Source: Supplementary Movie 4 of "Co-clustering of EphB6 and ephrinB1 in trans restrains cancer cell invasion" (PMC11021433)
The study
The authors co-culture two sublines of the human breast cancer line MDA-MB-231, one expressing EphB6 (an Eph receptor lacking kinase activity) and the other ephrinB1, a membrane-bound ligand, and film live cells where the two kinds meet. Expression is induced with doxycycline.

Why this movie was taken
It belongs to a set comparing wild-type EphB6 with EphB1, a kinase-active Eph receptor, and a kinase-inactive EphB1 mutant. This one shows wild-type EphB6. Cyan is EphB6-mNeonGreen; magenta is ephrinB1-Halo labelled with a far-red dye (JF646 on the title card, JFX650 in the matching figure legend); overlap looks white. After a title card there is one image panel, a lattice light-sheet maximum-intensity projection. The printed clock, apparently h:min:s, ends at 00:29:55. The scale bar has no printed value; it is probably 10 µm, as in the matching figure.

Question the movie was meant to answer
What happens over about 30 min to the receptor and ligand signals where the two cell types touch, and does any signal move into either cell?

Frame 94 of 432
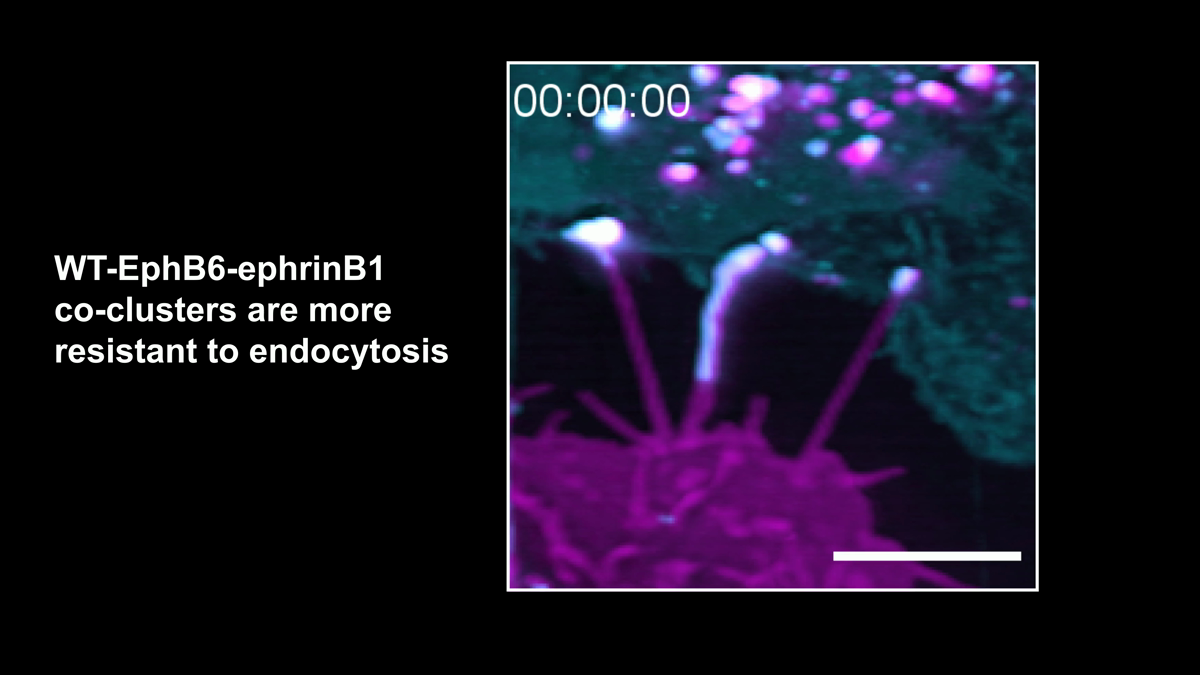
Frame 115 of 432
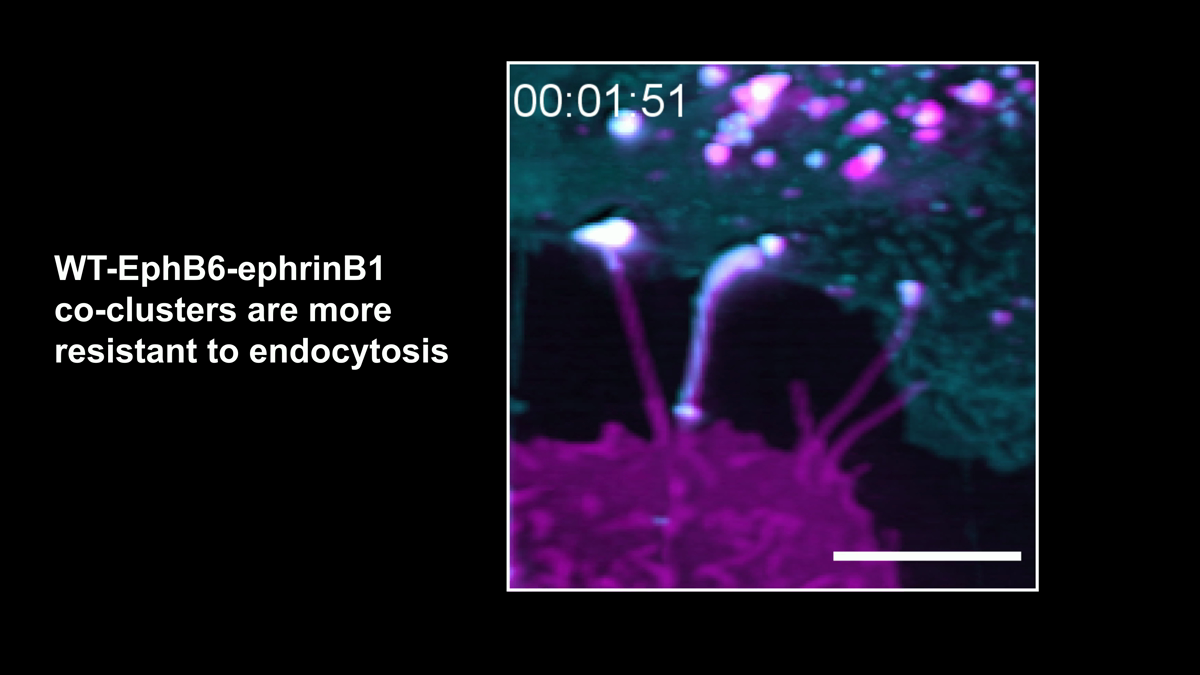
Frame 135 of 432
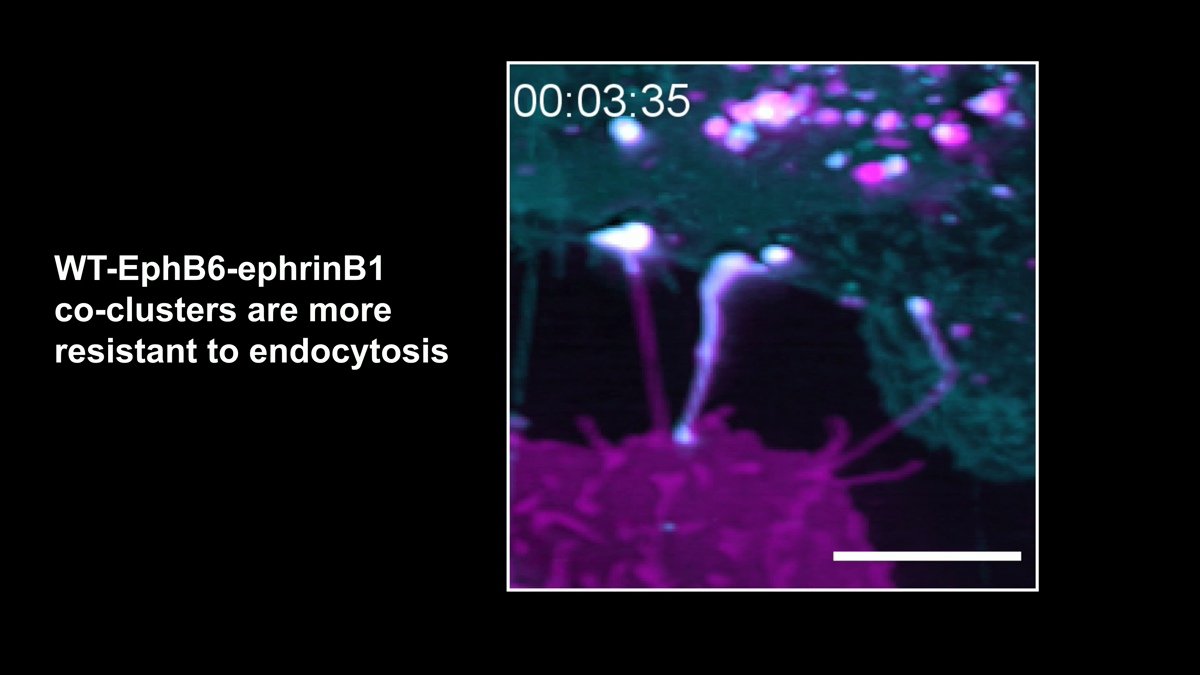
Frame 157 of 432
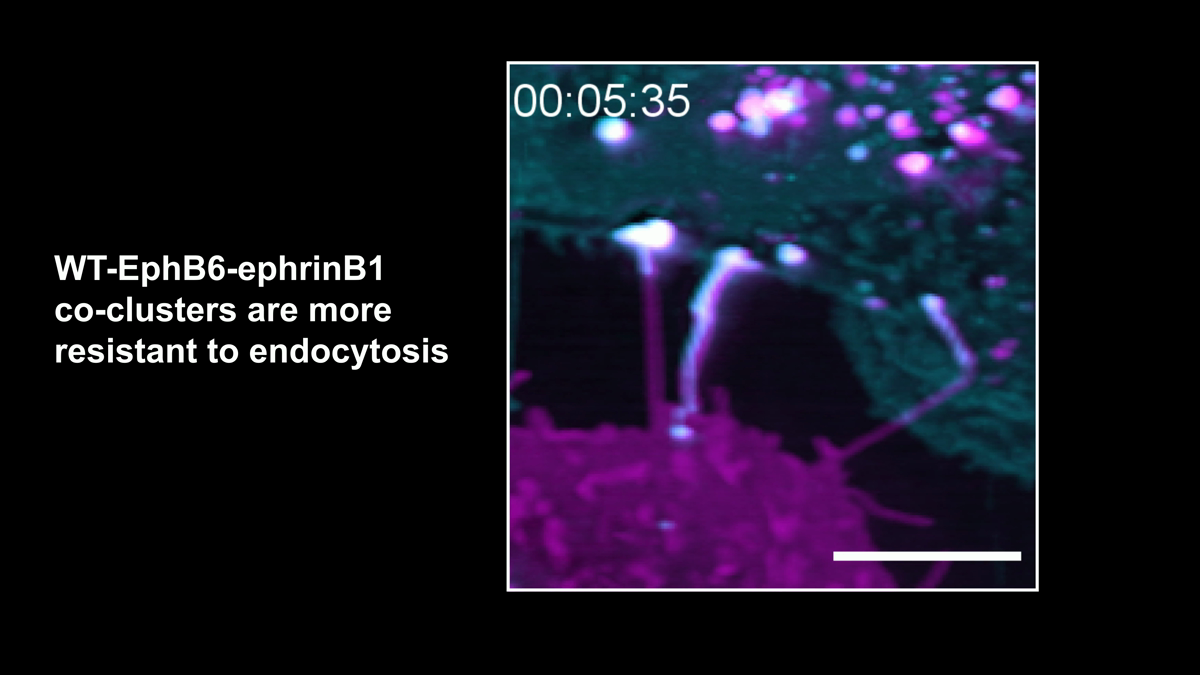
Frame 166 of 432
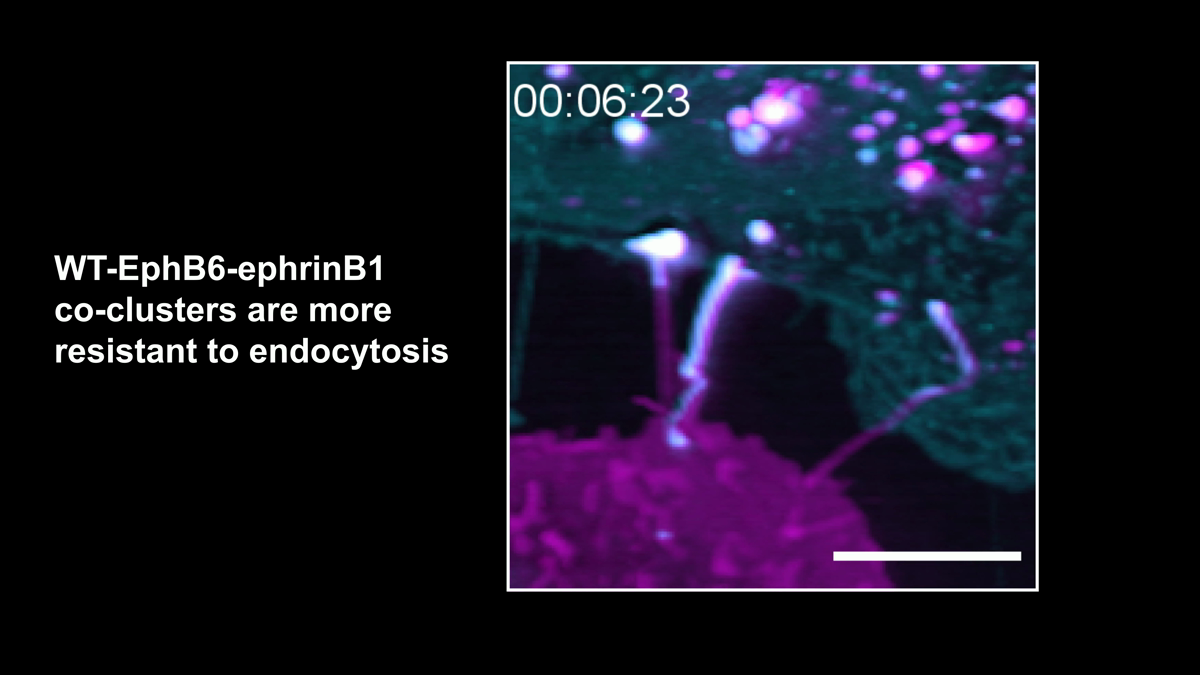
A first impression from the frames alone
Neighbouring filopodia end in two states: a huge tip cluster on a bare shaft, or a coated shaft with a small tip cluster. Seen: the filopodium ending in the brightest co-cluster stays ligand-only along nearly all its shaft for about 30 min. The adjacent bridge and the right filopodium become double-labelled along most of their length and have much smaller tip clusters. All three start from the same ephrinB1 cell, and two were briefly side by side around frames 185-210, so ligand supply alone is unlikely to explain the difference. Inference: receptor membrane may either compact at the tip or extend as a protrusion along the shaft, with the two outcomes competing for receptor or actin. The notes describe each bridge but not this inverse pattern.

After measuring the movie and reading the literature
Receptor coats on filopodia come and go
Where filopodia of one cancer cell touch a cell carrying the receptor EphB6, a bright tip on a bare shaft and a fully coated shaft are not two fixed end states: one of three filopodia here changed from bare to coated, and one bridge measured in another movie lost its coat.

Three filopodia of one ephrinB1 cell touch EphB6-bearing cells. The first reader saw a rule: a huge tip cluster goes with a bare shaft, a coated shaft with a small tip. The rule fails at the first image for one of the three: the right filopodium begins with a bare shaft and the smallest tip. Trends within the three disagree in sign.

The contrast between the other two is real. On the left, receptor signal on the mid-shaft equals empty background at 11 of 12 times, although ligand is plain there; the tip is at least about twice as bright as the centre's. Its coated collar does lengthen, from 2 to 4 µm. The centre filopodium is coated to its base within about three minutes and later dims.

The right filopodium changes state. It gains a 7 µm coat while its tip fades, much of this while it lies over the receptor cell, so contact probably matters. In the boxed region of Movie 6, two of two bridges become coated. In Movie 1, the one bridge measured goes from fully coated to 19% coated in 29 minutes. I chose that bridge because it visibly changed, so it gives no frequency. No bridge in Movie 4 lost its coat.

A repeat measurement went against my first reading. I had found that the Movie 1 tip doubled as the coat left. With the neighbouring cluster excluded, the tip first dipped and then ended 25% above its start; the neighbour's tip rose more, and the cluster at the ligand-cell end rose too. The coat is lost, but its destination is unknown. Likewise, the coated strand gathered beside the giant tip in Movie 4 brought no measurable rise there, and that tip is saturated.

The best account is stages of one spreading and engulfing process, with coats that can also be lost, rather than two competing outcomes. Competition for receptor or actin is untested: there is no actin label or perturbation, and the images are scaled projections.

Much of this is already on the page. Fig. 2c prints both appearances, Fig. 3 gives the forward sequence, Fig. 1c shows the Movie 1 bridge before and after, and Supplementary Fig. 3e shows a blob on a ligand-only filopodium near a coated tubule. The Discussion describes sliding clusters and says cluster size favours engulfment. What remains is modest: coat loss from one bridge, unremarked, and of a kind with zippering and unzippering known between axons (abstract opening only). Deciding needs unsaturated three-dimensional totals on many bridges.

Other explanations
1. Two discrete outcomes competing for receptor or actin (first reader), about 10%. For: A stays bare and B coated for 30 min. Against: C starts bare with the smallest tip and changes. No actin or membrane marker and no perturbation, so competition is untested.
2. Coat reports how much filopodium lies on the receptor cell; contributor, about 35%. For: C coats while over the EphB6 cell. Against: B's coat spans free space and C's later extends beyond the cell edge.
3. Movie 1 coat loss is clusters sliding along the tube and into the ephrinB1 cell, the authors' account of this very bridge (Fig. 1c), rather than collecting at the tip; about 40%. For: end cluster rises, the paper describes lateral diffusion. Against: the tip also rises.
4. Display threshold or projection hides receptor on A's shaft, about 5%: background-level at 11 of 12 frames, whereas coated shafts read about 50-160. A dim trace cannot be excluded.
5. A's giant tip is several merged tips or an older collapsed coat, about 30%; its origin precedes the movie.
6. Bleaching: may explain B's dimming, not opposite shaft and tip changes in C.
Items 2, 3 and 5 are compatible with the best explanation.

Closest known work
PMC11021433 (source, opened): same cells and molecules; forward engulfment, lateral diffusion of clusters and, in Fig. 1c, the coated and later bare states of one bridge. Left over: that the whole coat disappears from the bridge is not stated or measured, and C's bare-to-coated change is not plotted.
PMC5836524 (opened, passages only): EphB2-ephrinB1 co-culture, clathrin/Eps15R-dependent trans-endocytosis and repulsion; the passages returned have nothing on coat versus tip on filopodia.
PMC5478281 (not opened, abstract opening only): axon shafts zipper and unzipper; analogue of reversible lateral adhesion.
PMC8843091 (not opened, abstract opening only): retrograde zippering of neurites; analogue of spreading.

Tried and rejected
Inverse tip-coat rule (fails for 1 of 3 at frame 94; within-bridge signs disagree). Tip doubling during coat loss in Movie 1, withdrawn after excluding the neighbour. Strand uptake raising A's tip signal (no rise, saturated). B's falling >90 length as retraction (mostly dimming). A's bare shaft as a display artefact (background-level at 11 of 12 frames). Splice or jump (none). Shared parent cell as a ligand-supply control (does not equalise local supply).

